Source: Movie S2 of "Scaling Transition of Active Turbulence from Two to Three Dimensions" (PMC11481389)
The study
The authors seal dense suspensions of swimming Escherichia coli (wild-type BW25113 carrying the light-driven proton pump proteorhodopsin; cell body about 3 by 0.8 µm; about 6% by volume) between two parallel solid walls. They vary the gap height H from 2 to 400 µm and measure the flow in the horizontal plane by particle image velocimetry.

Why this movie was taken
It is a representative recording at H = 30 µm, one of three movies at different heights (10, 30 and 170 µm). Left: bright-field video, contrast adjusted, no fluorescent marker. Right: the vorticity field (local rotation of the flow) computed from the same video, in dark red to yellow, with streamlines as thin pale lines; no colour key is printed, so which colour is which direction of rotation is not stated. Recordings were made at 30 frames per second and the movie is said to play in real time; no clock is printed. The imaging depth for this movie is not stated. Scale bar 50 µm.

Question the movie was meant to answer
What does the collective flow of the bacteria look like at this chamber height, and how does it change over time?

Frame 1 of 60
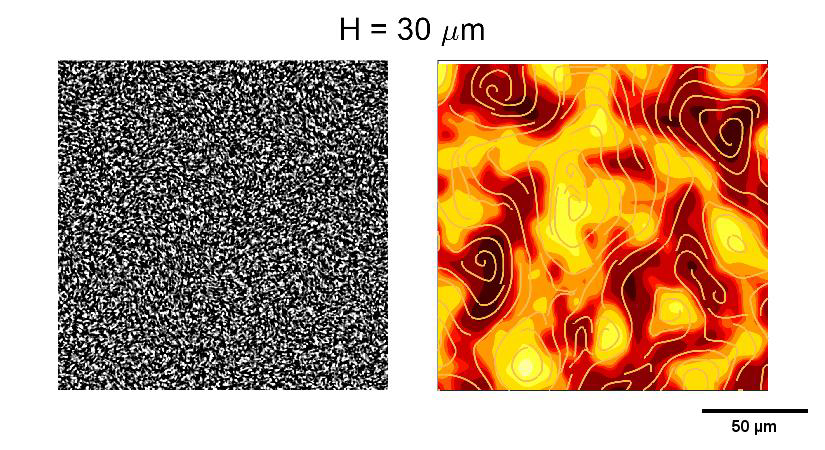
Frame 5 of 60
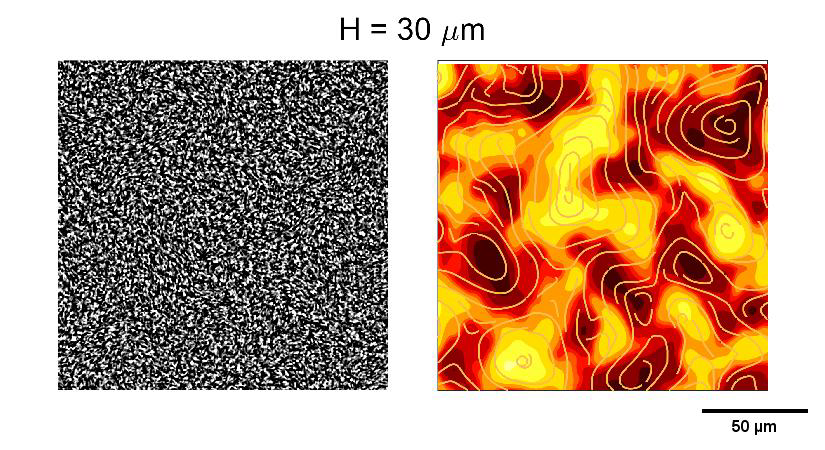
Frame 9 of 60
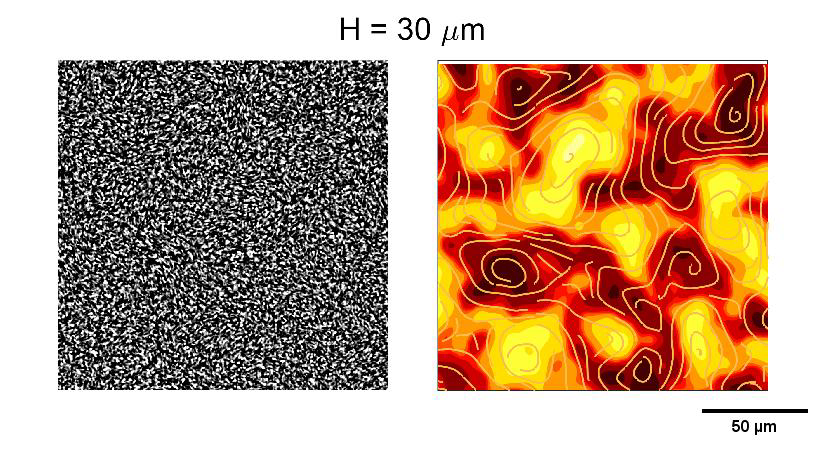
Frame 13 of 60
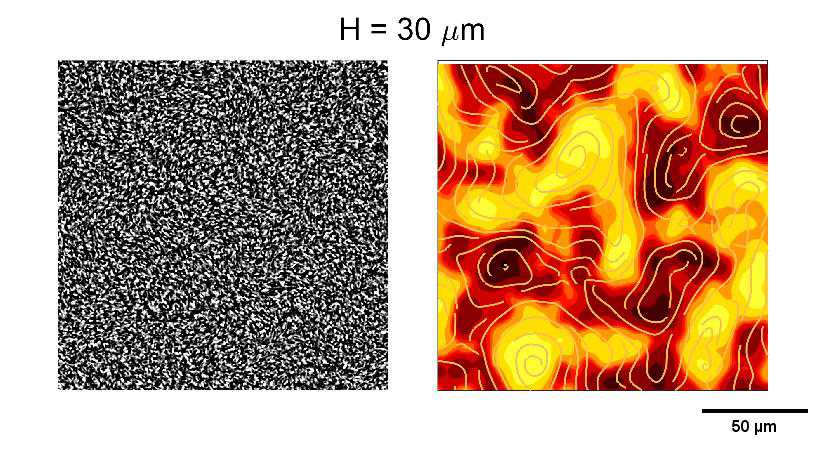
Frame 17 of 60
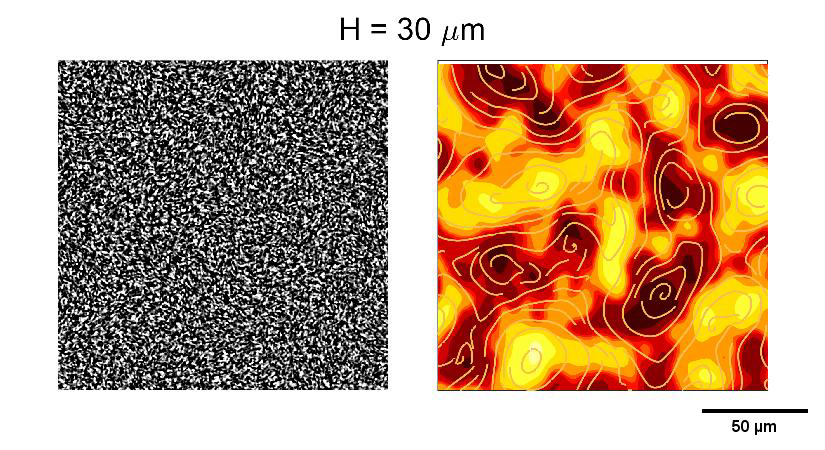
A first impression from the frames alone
Elongated vortices swing their long axes in a direction set by their rotation sign. Frames: most elongated swirls of the dark sign turn their long axis counterclockwise. The left vortex goes from upright to sideways (1–9), as do the fused eddy (about 17–27) and the lower vortex (43–56). The upper core goes from left-leaning through flat to right-leaning (31–38), and the upright strip tips left at its top (51–60). Swirls of the bright sign turn clockwise: the central eddy goes from upright to right-leaning to flat (5–19), and the compact vortex from left-leaning through upright to right-leaning (29–43). A quarter turn takes very roughly 8–14 frames, or 0.3–0.5 s if frames are consecutive. The notes record these tilts one by one but never as one rule. Known: an elongated patch carried by its own circulation turns in its own sense. Inference: each vortex's flow turns the patch of aligned cells that drives it, sweeping its tips into new neighbours, so links and breaks could follow from this turning. It would also mean that material turning coexists with the core handovers. The colour key is missing, so whether the turning matches the vortex's own rotation is untested. The sheared arm (39–51) and the counter-rotating partner (24–31) hold their tilt and are exceptions.

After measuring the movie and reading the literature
Bacterial whirls' shapes tend to turn with their spin
In one movie of densely packed swimming bacteria between two walls, the outlines of 39 of 53 tracked whirls swung round in the same direction as the whirl itself was spinning; why they turn was not settled.

The first reader saw whirls swing their long axes in a direction set by colour, but could not say whether that matched their spin. Measuring flow from the bright-field panel settles this: bright is clockwise, dark counterclockwise, with correlation 0.89 to the authors' map. The reported swings are in each whirl's own sense.

I then tracked every vorticity extremum without selection. In this one movie 39 of 53 tracks turned in their own sense (p=8e-4), and 36 of 44 with a larger disc, but only 14 of 20, not significant, with a smaller one. Matched noise gave about 50%, and an imposed rotation was recovered. Isolated whirls turn about as fast, so merging is not the cause. This is a tendency, not a rule. A quarter turn takes about 16-20 frames, slower than the reader judged, and the most elongated whirls, the reader's subject, turn least. Neither other movie confirms it by track: 57/97 or 15/37 at H=10, and 9/15 or 11/20 at H=170.

The cause is not settled. The test that mattered most went against simple passive carriage: displacing the map by the measured flow turns shapes only 1.6-1.8 degrees per frame, against 5.4-5.6 observed. Stronger whirls barely turn faster. Still, flow displacement predicts later H=30 maps better than no motion and predicts individual turning angles there and narrowly at H=170, but not at H=10. Speckle riding with the flow is unlikely, because it is forgotten within four frames while turning persists at that lag. A known minimal model of active fluids, which I simulated, turns its whirls in their own sense in 74-78% of steps. The sign tendency is therefore what existing theory would produce, and I put advection by the flow at about 60% as main cause.

The gap between observed and passive turning is the less ordinary part. No single advection strength in the model fits both the turning and the displacement. PIV smoothing or out-of-plane flow may explain it, and the gap is small at H=170. The reader's mechanism, flow turning a patch of aligned cells, is untested: cell axes cannot be read here. Nor was the suggested role in links and breaks tested.

The source paper models vortices as circular and says it ignores irregular shapes and complex kinetics; Figs 1-3 show no shape turning, and Figs 4 and 5 were not opened. The nearest paper opened is PMC8463610, a simulation with the same advective term. What remains new is the count in a real bacterial movie and an unexplained gap.

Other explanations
1. PIV texture artefact (speckle riding with the flow imprints on the map): about 5%. Texture correlation along the flow is 0.095 at 2 frames and about zero at 4, yet turning persists at lag 4 (72-78% own-sense, -4.5 and +5.7 deg/frame).
2. Chance or selection: about 5% for H=30. Against it, unselected tracking and the OU null; for it, R=20 is not significant, tracks are not fully independent, and the other movies do not confirm by track.
3. Merging and splitting: not the main cause; isolated cores turn about as fast.
4. Solid-body turning by the whirl's own spin: median turn 4.9 resembles the disc angular velocity 5.2, but displacement by the full measured flow, strain and shear included, turns shapes far less, and turning barely scales with spin. Possibly a coincidence.
5. The excess over the warp comes from PIV smoothing or out-of-plane flow: about 50% for the size of the gap. My PIV recovers 0.88 of speed and 0.81 of curl on one known field, frame 21; 1.2-2x flow does not close the gap, but scale-dependent smoothing is not excluded.
6. Cells turned by the local spin (the reader's mechanism): untested.

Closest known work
Nearest opened: PMC8463610 (passages), a 2D generalized Toner-Tu simulation with active advection lambda u.grad u, about vortex crystals. Same: flow-carried pattern in active turbulence. Differs: simulation only; the passages read do not report axis turning, though my run of its equation gives it. Left as new: a count of own-sense shape turning in a real E. coli movie, and the unexplained gap to passive displacement.

PMC11929451 (passages opened): bacteria in cylindrical wells, azimuthal modes n=0,1,2, vortex reversal and four-vortex pulsation. Same: mode analysis of bacterial vortices. Differs: confined wells, reversals rather than shape turning of free whirls.

PMC11481389 (source, opened): spatial statistics.

PMC5440851 (seen in search lists only, not opened): onset of meso-scale turbulence in active nematics.

PMC3437854 (Wensink 2012): not in the open collection; from memory its model has the same advective term, a lead only. Kirchhoff's turning elliptical vortex patch is textbook knowledge.

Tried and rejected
- First PIV ran out of memory after the main movie, a second attempt returned nothing; replaced by windowed FFT PIV.
- Cell-axis structure tensor: too weak to use, so neither for nor against the aligned-patch mechanism.
- Time-shuffled null: too few linkable steps (n=54 and 23), and it gave 70% for dark; the OU surrogate and track counts were used instead.
- Solid-body reading from similar rates: dropped after the warp test.
- One model lambda for both turning and displacement: did not fit. The model was run from one random seed per lambda at one activity value.
- Physical rates are not quoted as firm: at 30 fps my mean speed is about 35 um/s, above the 26.7 um/s top label in Fig. 3b for H=40, so the frame interval may not be exactly 1/30 s.
- Not tested: whether links and breaks follow from the turning.

